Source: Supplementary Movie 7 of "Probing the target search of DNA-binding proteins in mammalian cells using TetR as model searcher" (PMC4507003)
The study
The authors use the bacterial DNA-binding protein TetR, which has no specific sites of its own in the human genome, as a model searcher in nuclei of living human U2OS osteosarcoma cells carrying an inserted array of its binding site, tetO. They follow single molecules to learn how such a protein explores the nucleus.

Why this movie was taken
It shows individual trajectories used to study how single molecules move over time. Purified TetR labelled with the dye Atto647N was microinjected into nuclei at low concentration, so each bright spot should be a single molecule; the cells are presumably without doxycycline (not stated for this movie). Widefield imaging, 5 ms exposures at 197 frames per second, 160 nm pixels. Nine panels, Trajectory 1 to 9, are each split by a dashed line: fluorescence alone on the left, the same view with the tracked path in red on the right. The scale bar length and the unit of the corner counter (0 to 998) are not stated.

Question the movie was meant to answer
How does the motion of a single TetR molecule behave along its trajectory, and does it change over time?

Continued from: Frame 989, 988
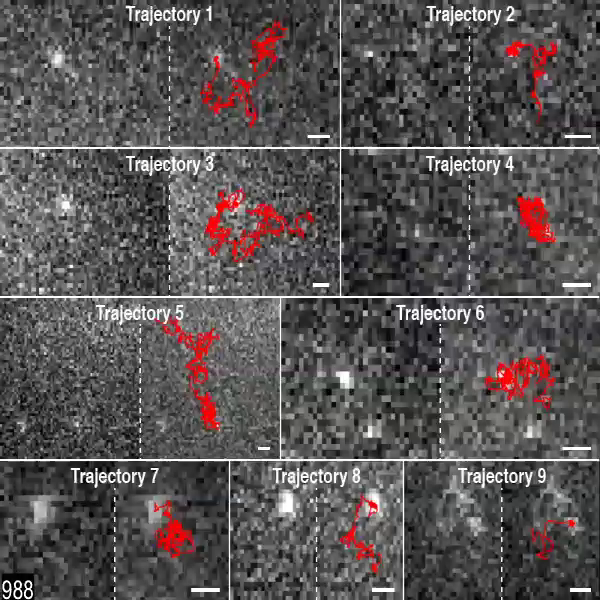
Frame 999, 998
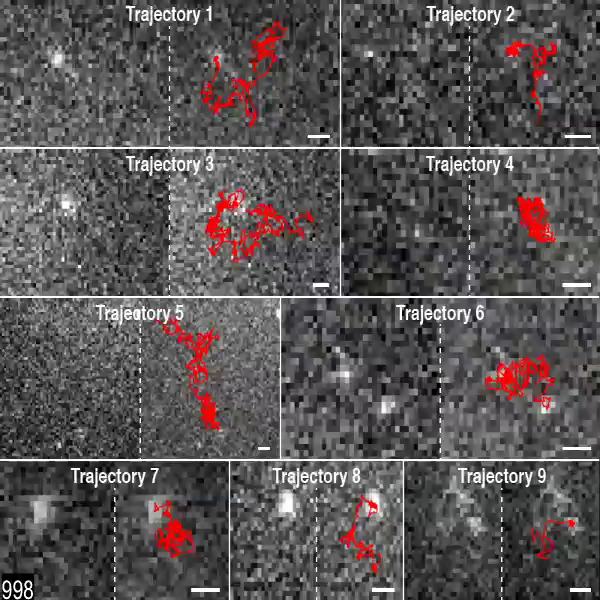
TetR molecules in one nucleus can differ sharply in mobility, as Trajectory 6 shows at the end of the movie. The tracked molecule stays at its knot, while the visitor below it shifts by 992, then moves about 1 µm toward the knot between 994 and 996 and slightly further by 998, still more than 1.5 µm away. One is probably held by weak DNA contacts or a small chromatin pocket while the other diffuses nearby, so crowding alone cannot be stopping everything here. The tracked spot dims at 992, recovers by 994 and fades again at 998, through defocus, motion or dye fluctuation; this does not show release.

The molecule in 3 remains immobile where it stopped at about 620. The one in 5 has no clear spot at 998, and its path adds almost nothing.

Overall, the tracks support mobility that changes along individual paths, in both directions, without identifying what retains each molecule or showing a tetO site. The other six remain frozen.

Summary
TetR, with only the inserted tetO array as specific target in these nuclei, alternates mobile search with complete stops. When stopped, a molecule jitters by about 0.05 µm, no more than a fixed neighbour, whereas mobile stretches cover micrometres. Weak nonspecific DNA contacts or very small chromatin pockets probably hold the stopped ones. Some stops ended: the molecule in Trajectory 2 paused at about clock 10–46, left, then stopped again from about 174; in 4, a stop from about 86 ended at 212; in 7, one from about 254 ended at 330. In 8, a slow stretch ended abruptly at about 194. Other stops lasted to the end of their panels: in 9 from 18, in 6 from about 320 with only small shifts, and in 3, after roaming about 6 µm, from about 620. In 1, the molecule moved off at 568–578 and stopped by about 596. The molecule in 5 stayed mobile almost throughout. Panels end at different times, with only 3, 5 and 6 running late, so frozen panels are not dwells.

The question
Single TetR molecules do not keep one uniform motion. The best evidence is 9 (18), 3 (620) and 6 (320), which switch from wandering to immobility, and 2, 4 and 7, which stop and then move again. Stops this tight and long are hard to explain by chance in a random walk; short pauses in moving tracks could still be chance. Within these tracks, motion tends to slow: eight of the nine are clearly less mobile in their last fifth than in their first, while 4 goes up and down. This need not be a property of TetR, since mobile molecules leave focus and end their tracks sooner, and the examples were probably chosen. The movie cannot show whether stops are binding or trapping in unresolved pockets. The image changes every two counter units, too often for milliseconds with 5 ms exposures, so the counter probably counts camera frames; the stop in 3 then lasts nearly 2 s. Nearby molecules and lost spots sometimes make identity uncertain.

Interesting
1. TetR shows two kinds of retention: tight stops at one point, and movement within patches that leaked, as in 4 and 7. Chromatin may form porous compartments while single DNA contacts cause the stops. Confidence is high for the two patterns, low for their causes. Co-imaging labelled chromatin, and comparing a DNA-binding mutant with an inert protein of similar size, would separate them.

2. Nearby molecules differed in mobility: in 6, a companion jumped away at about 194–200 while the tracked molecule stayed within about 0.4 µm, and another moved about 1 µm at 994–996 beside the immobile one. The contrast is fairly certain; its cause is not, as depth may differ. Three-dimensional tracking of many neighbouring pairs would test this.

3. TetR often returned to explored ground while mobile, as in 3, 5 and 7. In other work, p53 alternates fast diffusion with slow, compact sampling of dense chromatin [PMC10575952], and P-TEFb oversamples its surroundings [PMC4095940]; TetR, which did not evolve in this nucleus, may be guided similarly. Confidence is low, because random walks also revisit positions. Turning-angle and return statistics could be compared with simulated diffusion that includes localization error and tracking losses.

